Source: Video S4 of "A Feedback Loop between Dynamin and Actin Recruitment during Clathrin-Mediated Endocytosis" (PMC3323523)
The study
The authors image living NIH-3T3 mouse fibroblasts by TIRF microscopy, which shows the adherent cell surface, and ask how dynamin, actin and N-BAR proteins depend on one another at clathrin-coated structures.

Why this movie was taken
It tests a dynamin1 point mutant, T65A, which has low GTP affinity and low GTP hydrolysis, during acute treatment with latrunculin-B, a drug that disrupts actin. Endogenous dynamin is still present. Left panel (TfR7): transferrin receptor tagged with pH-sensitive pHluorin, imaged at about pH 7.4; its spots mark clathrin-coated structures. Right panel: Dyn1(T65A)-mCherry in the same cell area. Both are greyscale. In a typical experiment the cell is perfused with DMSO vehicle for about 13 min, then 2.5 µM latrunculin-B for about 26 min, then DMSO washout; exact switch times for this movie are not stated. The printed clock runs from 00 to 56 min. No scale is given.

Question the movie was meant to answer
Does disrupting actin change how mutant dynamin is distributed at clathrin-coated structures, and what happens when the drug is removed?

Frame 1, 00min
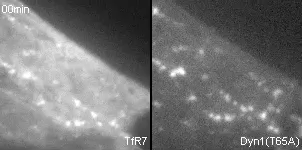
The ventral membrane of this fibroblast gathers transferrin receptor into clathrin-coated pits. As a pit deepens, dynamin assembles around its neck, and GTP hydrolysis by that collar drives scission. N-BAR proteins bind curved membrane and dynamin, and from other work, branched actin polymerises around the invagination, probably helping to constrict and elongate the neck. Dyn1(T65A) binds and hydrolyses GTP poorly, so it should still assemble but stall scission, even though endogenous dynamin remains. Latrunculin-B sequesters actin monomers, so the experiment asks whether the mutant's arrangement depends on continuous actin turnover.

At this point the cell is presumably still in vehicle. TfR7 receptor is spread through the plasma membrane as a diffuse haze and concentrated in discrete spots. Dyn1(T65A) is enriched at most of the same sites, over a weaker diffuse pool that is probably cytosolic or unassembled on membrane. Its brightest assemblies are clumps and short rows of adjoining spots rather than evenly scattered single puncta, which fits mutant dynamin accumulating at persistent or clustered coated structures. One frame cannot show how long they last, nor whether each patch is one stalled structure or several neighbouring pits.

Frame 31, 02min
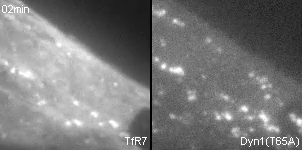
The mutant dynamin is arrested but not frozen. The largest Dyn1(T65A) assemblies hold their ground for two minutes with TfR7 receptor still concentrated beneath them, much longer than the brief dynamin burst, lasting tens of seconds, known from other work at productive pits. This supports stalled or long-lived coated structures, though individual scission events cannot be read here.

Within and around these sites, dynamin keeps rearranging. Near the concave cell margin, neighbouring patches extend into an almost continuous row and then partly separate again. A fainter chain closer to the long free edge brightens, breaks into puncta and shifts position. One small inland group largely fades in both markers, so not every structure is permanent; it may have internalised, disassembled or moved. Motion this local, probably in vehicle, fits clustered pits or tubulated necks being pushed and pulled by actin, but actin is unlabelled, so the coming latrunculin-B must test that.

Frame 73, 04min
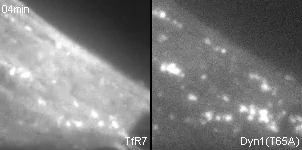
While the receptor-rich sites stay put, the mutant dynamin on them surges, spreads and recedes within a minute or so. Near the concave margin, Dyn1(T65A) expands around 03 min into one broad irregular mass, then resolves into separate clumps by 04 min. Closer to the free edge, the faint chain quickly condenses into a bright patch, holds for over a minute, then stretches into a dimmer arc. The large inland row also compacts into a denser patch.

TfR7 beneath the main clusters changes far less, so these surges need not mean new receptor-laden pits. More probably, dynamin is loading onto and leaving necks or tubules that stay attached to stalled pits, or these necks are being bent in and out of the TIRF field. One patch does emerge late beside a short row, with faint TfR7 nearby, perhaps a new or relocated structure. This restlessness, presumably still in vehicle, is the baseline against which to judge latrunculin-B.

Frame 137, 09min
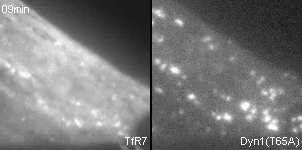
The mutant dynamin assemblies are redistributing into smaller units, while the main receptor-rich sites stay anchored. By 05 min Dyn1(T65A) near the free edge has stretched into a curved string reaching toward the concave-margin cluster. It then breaks into puncta, and by 09 min its outer members have dimmed and a loose knot of small spots remains at its inner end. The concave-margin mass likewise goes from thick bars to separate patches from about 06 min, and the inland row splits too. Only faint TfR7 puncta accompany the string, which fits dynamin-coated tubules bending or fragmenting, or closely spaced pits moving apart.

One isolated inland punctum persists, becomes compact and bright at 08 min, and is gone by 09 min. Endogenous dynamin may have completed scission there, but disassembly or movement out of the TIRF field would look the same.

This is probably still vehicle, so fragmentation alone cannot later be taken as a latrunculin-B effect; loss of the ongoing motion would be more telling.

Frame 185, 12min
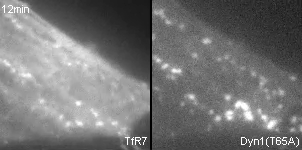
Mutant dynamin assemblies are merging as well as breaking up, so the fragmentation I described at 09 min looks like one phase of a reversible cycle rather than a steady trend. Near the concave margin, a compact Dyn1(T65A) patch spreads and splits into several pieces by about 11 min. The pieces then line up as short bars that join into a thick, bent arc at 12 min. The knot toward the free edge briefly condenses around 10 min, then loosens into dim, scattered puncta.

TfR7 sites near the margin largely hold position, though one beneath the arc stretches into a short streak. Dynamin is therefore probably reorganising on membrane still anchored to long-lived coated structures, perhaps necks or tubules swinging and touching. Loading and unloading at adjacent pits could look similar.

The inland row keeps its place. With vehicle probably about to end, this minute-scale shuffling is the motion latrunculin-B should suppress if actin drives it.

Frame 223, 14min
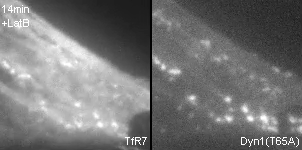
Latrunculin-B arrives at 13 min by the printed label, so the earlier notes were indeed describing the pre-drug state. Within about a minute, the mutant dynamin near the concave margin changes from extended, shifting assemblies to more compact ones. The bent Dyn1(T65A) arc was already shortening and breaking before the label. Its pieces briefly rejoin, then resolve into two puncta that barely move through 14 min, each close to a TfR7 spot, as if dynamin were settling back onto its anchored coated structures. Farther inland, a patch that had stretched into a streak just before the label draws back into one compact spot within about half a minute. The neighbouring assembly instead loosens into a mottled patch with one bright focus, and the chain toward the free edge dims.

Losing new actin polymerisation could stop necks or tubules being pulled sideways, but this early the baseline cycle of merging and splitting could look the same.

The cell itself is probably responding: the notch at the concave margin enlarges and the TfR7 haze becomes streaky, suggesting retraction or uneven adhesion as cortical actin weakens. Changed membrane height in the TIRF field could therefore contribute to the dimming.

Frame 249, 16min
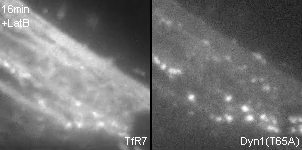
Latrunculin-B now appears to be stopping the local shuffling of mutant dynamin. The two Dyn1(T65A) puncta formed from the arc keep their places and become rounder, and the patch farther inland, already compact by 14 min, stays a single round spot. The inland row also holds. Most still overlie TfR7, so the coated sites and their dynamin survive early actin loss. Because this calm has outlasted the minute-scale rearrangements seen before the drug, it strengthens the idea that actin pulls necks or tubules sideways, although the quiet period is still short.

The cell body is yielding at the same time. The free edge nearest the concave notch retracts, leaving faint membrane fragments outside, and a small dynamin group slides steadily along with it, probably carried by the shrinking cortex rather than moving independently. The TfR7 haze separates further into long bands, probably where membrane lifts between remaining adhesions, and the haze along the concave margin starts to darken. Dimming of dynamin puncta near this edge may be disassembly or lifting out of the TIRF field.

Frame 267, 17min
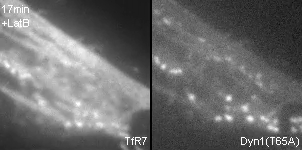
Latrunculin-B leaves the mutant dynamin anchored but quiet, while the cell around it keeps yielding. Near the concave margin, the main Dyn1(T65A) puncta and the inland row neither merge nor spread over another minute, and most still sit on TfR7 spots. The compact punctum inland of the margin begins to dim late in the minute while TfR7 beneath it stays level, and a faint new punctum appears between two stable neighbours. Dynamin can therefore probably still load and unload locally, even though the large rearrangements seen before the drug have stopped. This lengthens the calm and supports actin as the source of the sideways motion.

The larger event is mechanical: the cell is losing contact along its concave side. The faint membrane sheet below the lowest TfR7 band loses about a quarter of its signal in just over a minute, with diffuse dynamin falling alongside, and the notch widens. Thin membrane there has probably peeled from the glass or retracted once its actin support weakened; TIRF cannot tell these apart. At the free edge, the outermost dynamin group fades, and a neighbouring punctum shifts inward. TfR7 bands sharpen along the cell's length, consistent with ventral membrane remaining close to the glass only along certain tracts.

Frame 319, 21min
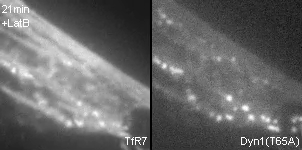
Under latrunculin-B, the mutant dynamin has separated into two behaviours. The bright Dyn1(T65A) puncta near the concave margin and the inland row stay in place and mostly compact, still over TfR7 spots. After about eight minutes of drug, none has spread or fused into the broad masses and arcs seen in vehicle. Stalled dynamin therefore does not need ongoing actin assembly to stay on coated structures, whereas its large sideways excursions probably do.

Weaker sites still turn over. Between the stable puncta, the newcomer seen at 17 min is gone by 20 min, while another appears about 18 min and peaks just after 20 min, with TfR7 rising alongside. This suggests that a coated site can still form. In the weak chain toward the free edge, middle members fade, one punctum appears at the inner end for two to three minutes and disappears, and the outer members drift slightly along the edge. Fading could be dynamin unloading or membrane lifting out of the TIRF field, but simple bleaching should have dimmed the bright puncta too.

The strip of membrane along the concave margin keeps leaving the TIRF field, losing about another quarter of its signal. The notch grows only slightly and the free edge barely moves, so the cell gives way mainly along its concave side.

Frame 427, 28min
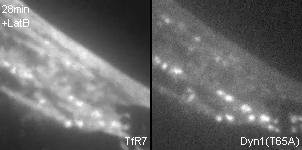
Even after about 15 minutes of latrunculin-B, this membrane can still build a receptor-rich site and load mutant dynamin onto it. Beside a stable inland punctum, Dyn1(T65A) appears faintly from 22 min and strengthens into a distinct neighbour by 26-28 min, while a matching TfR7 spot emerges. This is probably a new or growing coated pit, though a neck separating slowly from the older site could look similar. Its gradual, local growth contrasts with the pre-drug surges.

Dynamin also gathers near the notch, where one patch becomes brighter and more compact over strengthening TfR7 as its outer neighbour shrinks. The other strong puncta hold position. A weaker patch along the concave margin loosens, and the free-edge chain mostly fades, so unloading continues too. Actin assembly thus seems needed more for large-scale motion than for dynamin recruitment.

The notch deepens again from about 26 min, leaving thin membrane remnants, probably still attached to the glass.

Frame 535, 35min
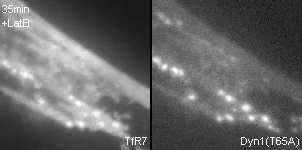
After some 22 minutes of latrunculin-B, the mutant dynamin stays locked onto its coated structures even as the cell gives way beside them. The strong Dyn1(T65A) puncta and the inland row keep their places over TfR7 spots for another seven minutes, without broad surges or fusions. This long calm makes a chance pause in the pre-drug cycle unlikely and supports actin as the source of the sideways motion.

The weak patch I described as loosening along the concave margin reverses: its small pieces gather within about a minute, fluctuate, and form one compact punctum by 35 min over a persistent TfR7 spot. Dynamin has probably collapsed back onto its anchored site.

The notch extends steadily inward from 30 min, leaving spiky membrane remnants beside the dynamin sites, which do not move with it. Weakened cortex is probably retracting between adhesions, although membrane lifting beyond the TIRF field could contribute. Dynamin puncta on the isolated remnant dim by 35 min.

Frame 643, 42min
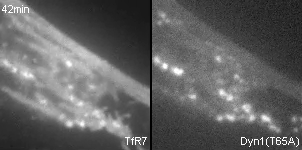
Even before latrunculin-B leaves, this fibroblast builds a coated site in the usual order, receptor first and then dynamin. Well inland of the concave margin, a TfR7 spot emerges around 38-39 min and strengthens until about 41 min. Dyn1(T65A) becomes detectable there at 39.3 min, less than a minute behind the receptor, then climbs slowly to a first plateau near 41 min and rises again at about 43 min. This probably marks a pit maturing until its neck can recruit dynamin, and it supports my earlier view that recruitment does not require normal actin assembly. The slow climb, rather than a burst of seconds, fits a mutant that loads but does not promptly complete its cycle.

The notch cuts further inward until about 38 min and then holds. The drug label disappears between 41 and 42 min, after about 28 minutes of treatment. At almost the same time, smaller dynamin puncta appear inland and between the strong sites near the notch, blurring the compact pattern, while the inland row holds. The notch border and neighbouring margin also look more ragged, with small membrane extensions. Returning actin polymerisation could be starting to stir necks and push membrane, but it is too early to call this recovery; some dynamin gain began under the drug.

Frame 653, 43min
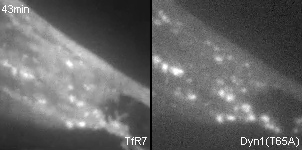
Latrunculin-B washout is now restoring contact between the fibroblast and the glass, and small mutant dynamin assemblies multiply before the large, stalled ones begin to move. Within about 40 seconds, the dark gaps between TfR7 bands fill into a more even haze, the inland side of the notch partly fills, and the sharp concave margin softens as faint signal spreads beyond it. Freed actin monomers are probably polymerising again, letting the cortex flatten and push membrane outward; membrane settling into the TIRF field without true protrusion could look similar.

Several faint Dyn1(T65A) puncta appear in succession inland of the notch and toward the free edge, where puncta had been sparse. At least one, beside a stable inland punctum, has a matching new TfR7 spot, consistent with fresh pit assembly, although renewed membrane contact could also bring existing pits into view. The strong puncta and inland row hold position, so the sideways motion that would best test actin's role has not yet returned.

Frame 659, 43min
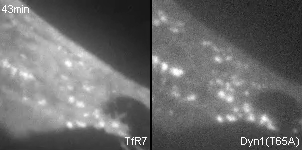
The recovering fibroblast is pressing a broad sheet of membrane back onto the glass along its concave margin, over the strip it lost early in the drug. Over about 24 seconds, the blurred TfR7 haze beyond the old margin brightens and gains a distinct outer edge, with a weaker rise in diffuse Dyn1(T65A) beneath it. Because faint signal already lay there and filled in so quickly, membrane settling into the TIRF field probably contributes much of this, perhaps alongside true protrusion driven by renewed actin assembly. The notch also becomes smoother and rounder, as if its cortex were regaining tension.

The new sheet has almost no dynamin puncta, so renewed contact alone does not reveal a hidden population of coated pits there. In the older membrane inland, small TfR7 spots sharpen near weak Dyn1(T65A) puncta, and the free-edge chain brightens at one point while losing a nearby punctum. Loading and unloading therefore seem livelier, but the strong assemblies still hold position, without broad surges.

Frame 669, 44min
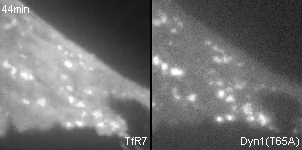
The recovering fibroblast has moved from simply re-flattening to actively remodelling its margin, which favours returning actin assembly over passive settling. Along the concave side, the smooth TfR7 sheet sharpens into scalloped lobes separated by a deepening cleft, so parts advance while others pull back. Beside the notch, the narrow remnant carrying strong dynamin sites fills out into a rounded, lobed pad that absorbs its spikes. Uneven protrusion and contraction probably drive this, though local lifting could deepen the cleft. The sheet still has almost no dynamin puncta.

Near the free edge, weak Dyn1(T65A) puncta brighten, and two neighbours partly join into a short bar while others form a chain beside it. A row of TfR7 spots sharpens there, fitting dynamin loading onto nearby coated sites or necks beginning to touch. Inland of the notch, several faint dynamin puncta instead dim. The strong assemblies and inland row change shape slightly but stay put, so edge recovery precedes any clear return of large dynamin excursions.

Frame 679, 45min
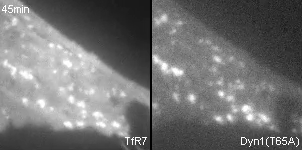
The recovering fibroblast is now closing its notch. Within perhaps 20 seconds, TfR7-bearing membrane spreads from the inner border and joins the pad carrying the strong dynamin sites, leaving a small dark gap behind the new edge. An advance that fast, with a trapped gap, suggests a lamella driven by restored actin assembly folding down onto the glass, though settling of raised membrane probably helps. On the concave side, the scalloped lobes flatten and the cleft grows shallower, so that edge is still fluctuating.

The strong dynamin assemblies beside the notch also begin to rework, the first hint that drug-sensitive motion is returning there. The outermost Dyn1(T65A) clump breaks into a mottled group of smaller pieces by 44:40, and an inner clump extends toward its neighbour until the two nearly touch at about 45 min, while TfR7 beneath stays largely in place. The inland row remains anchored, so this is local.

Coated sites are probably forming too. Several TfR7 spots sharpen along the old notch border before the membrane fills in, with only faint Dyn1(T65A), and another appears inland of the concave margin with a weak dynamin punctum. This fits receptor gathering before dynamin, though closer contact could also brighten existing pits. Near the free edge, the short dynamin bar resolves into one compact punctum with weaker neighbours.

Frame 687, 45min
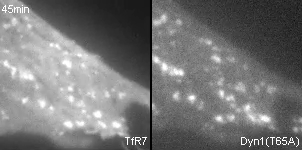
The recovering fibroblast goes further in reworking the strong mutant dynamin assemblies. Beside the notch, Dyn1(T65A) puncta that had drawn close now stretch into one another and link into a bent bar, while the TfR7 spots beneath stay largely in place. Renewed actin assembly is probably bending or extending dynamin-coated necks from anchored sites, although new loading between neighbouring pits could also bridge them. The inland row stretches slightly but barely moves, so recovery is local.

Dynamin also gains at smaller sites: a punctum beside the stable inland one strengthens as its existing TfR7 spot sharpens, and others brighten along the notch and free edge. Some inland receptor spots instead dim while dynamin persists, so the two need not rise and fall together.

At the concave margin, a folded rim appears, then a faint membrane lobe quickly spreads beyond it, suggesting a ruffle or lamella settling onto the glass. The gap trapped behind the notch edge largely fills, continuing its closure.

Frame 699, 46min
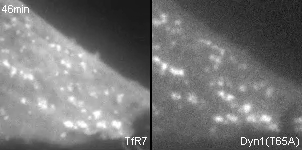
Mutant dynamin is merging and splitting again within about a minute, at a smaller scale than before the drug. Beside the notch, the bent Dyn1(T65A) bar separates into compact puncta over TfR7 spots that barely move, so the link I saw was transient. Farther inland, two neighbouring puncta partly join into a short bar.

The free-edge assembly changes most: its bright punctum breaks into smaller pieces that, with the nearby chain, form a curved string. TfR7 beneath it also divides and weakens, so here the coated site itself, and not only dynamin on its neck, is probably being pulled apart; unequal loading among crowded pits could contribute. This fits returning actin force, although actin remains unlabelled. The inland row still holds its place.

Membrane keeps advancing into the notch, and a small spike grows from the free edge. Both favour renewed actin-driven protrusion, with settling onto the glass probably helping to fill the notch.

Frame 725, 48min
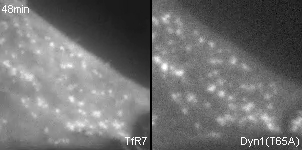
The strong mutant dynamin assemblies that latrunculin-B had held compact are now coming apart, the clearest sign yet that drug-sensitive motion has returned. Near the notch, four Dyn1(T65A) clumps spread toward one another, form a thin continuous bridge by about 47 min, then break into dimmer, mottled pieces by 48 min. Just inland, a short bar separates into three puncta that move apart in a chain. A faint string toward the free edge links into a wavy line and then fades. Even the inland row loosens: its largest clump thins at one end by about 47:30.

TfR7 fragments too: a few large spots beside the notch become a row of smaller ones. Bending necks alone cannot explain this; renewed actin force is probably dispersing clustered coated structures, though new pits forming between them could contribute. In other mammalian cells, branched actin pushes on the edges of flat clathrin lattices and splits large ones into smaller units [PMC9576739], so the force here may be a push from the rim rather than a pull on the neck.

Small TfR7 spots also gather near the concave margin, with weak dynamin becoming clearer around 48 min, so the re-spread membrane is probably gaining coated sites. The notch has stopped narrowing and holds its size.

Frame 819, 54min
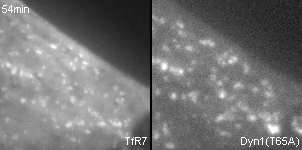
Several minutes into washout, mutant dynamin is again cycling between spread and compact states, much as it did in vehicle. Beside the notch, a Dyn1(T65A) bar condenses by 50 min, spreads into a hazy column at 51 min, trails out as a chain, then gathers into a very bright clump by 54 min. TfR7 there stays modest, so the surge probably reflects dynamin loading or gathering necks more than added receptor. This reversal supports actin turnover as the driver.

The inland row, already loosening at 48 min, now reshapes fully: it condenses into two main clumps around 52-53 min, then stretches again, though it never leaves its place. Near the free edge, one site elongates into a short bar in both markers, as if the coated structure itself were pulled out.

Small TfR7 spots multiply and shift along the notch border from about 49-50 min, with faint Dyn1(T65A) beside them from the start and clearer by 54 min, so no order of arrival can be read there. Re-spread membrane along the concave margin also gains puncta. TfR7 spots generally dim to a minimum near 53 min and then brighten, while dynamin contrast hardly changes. This probably reflects a passing imaging effect or a small change in bath pH sensed by the pHluorin rather than receptor loss.

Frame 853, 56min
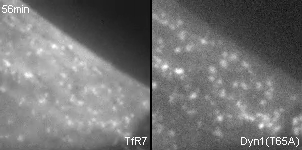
The mutant dynamin keeps cycling about a quarter of an hour after washout began, so recovery looks sustained. Beside the notch, the bright Dyn1(T65A) clump elongates, tightens again around 55 min, then spreads into neighbouring puncta as an almost continuous band before ending as a mottled, dimmer chain. TfR7 there also loosens from a row into smaller scattered spots, so coated structures are probably being moved apart along with their necks; dynamin unloading could add to the dimming.

Inland of the free edge, one punctum stretches into a bar within about a minute and divides into two that stay separate, probably a tubule or paired pits pulled apart. The inland row does the opposite, condensing into compact clumps in both markers.

Large excursions before the drug, long calm during it and motion after washout together suggest that actin turnover reversibly drives this lateral remodelling but is not needed to hold mutant dynamin at coated sites. Actin itself was never imaged here.

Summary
In this fibroblast, transferrin receptor gathers into clathrin-coated structures and dynamin assembles on their necks. Dyn1(T65A) handles GTP poorly, so it probably stalls there; overexpressing it is linked to long-necked pits in other work [PMC3561337]. Before the drug (00-13 min), mutant dynamin repeatedly spread into bars and arcs, fragmented and condensed within minutes, while the main TfR7 sites moved much less.

Latrunculin-B (label from 13.6 to 42 min) left strong dynamin puncta compact and nearly stationary over TfR7 spots. Weak free-edge assemblies mostly faded, a strip along the concave margin left the TIRF field (mainly 16-21 min), the notch retracted in stages, and membrane contact became banded. New sites still gained receptor and dynamin (18-20, 22-28 and 38-42 min).

After the label disappeared, that strip returned within about two minutes and the notch narrowed until about 46.5 min. Dynamin near the notch began to split and link from about 44:40, dispersed widely by 48 min, and cycled between spread and compact states until 56 min. Renewed actin turnover probably drives this by acting on necks and clustered coated structures.

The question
Yes: disrupting actin changes how mutant dynamin is arranged without removing it from its strongest sites. Near the notch, the dynamin pattern's correlation with itself about a minute later rose from 0.76 before the drug to 0.97 during it and returned to 0.77 after washout. TfR7 there went from 0.89 to 0.97 to 0.79, so the coated sites also became quiet and then more mobile than before.

The movie shows this reversible change clearly in one cell, but answers the mechanism only partly. Compaction of one arc began before the drug label, so the long calm is better evidence than the 14 min frame. Actin and neck shape were not imaged here. In the paper's Lifeact movie of another cell (Video S2), actin fibres fade over about four minutes of latrunculin-B and signal rises again a minute or two after its label ends, which fits this timing. In the wild-type dynamin movie (Video S3), TfR7 sites also become quieter under the drug and livelier after it, so the calm of coated sites is not special to the mutant. Persistence alone does not prove stalled scission, because coated structures can survive a scission event [PMC3062526]. Retraction altered TIRF contact, endogenous dynamin remained, and tubules, moving necks and neighbouring pits cannot be separated at this resolution.

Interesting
1. The inland row keeps its place from 00 to 56 min, through retraction and re-spreading; a nearby punctum does so until washout, then loosens into a cluster. They may be clathrin plaques or pit-forming hot spots. Plaques in other cells also survive latrunculin-A [PMC5511353]. Persistence is clear; the cause is a guess. Imaging clathrin, integrin and paxillin, followed by correlative electron microscopy, would test it.

2. After washout, dynamin puncta become about one and a half times as numerous as at 00 min, and smaller and more widespread. Pits may be initiating in excess, or large clusters may be dispersing into smaller units. The increase is clear in this cell, but membrane contact contributes. Track sites with a membrane-height reference and vehicle-only controls, and use pH switching to detect scission.

3. Recovery is staggered: edges re-spread first (43 min), assemblies near the notch move next (from about 44:40), and the inland row loosens gradually from about 47 min, reshaping most at 52-56 min. Actin may return first at the margin, or the row may be more firmly anchored. This is one cell. Imaging Lifeact or Arp2/3 during washout, or uncaging actin regulators locally, would distinguish these.

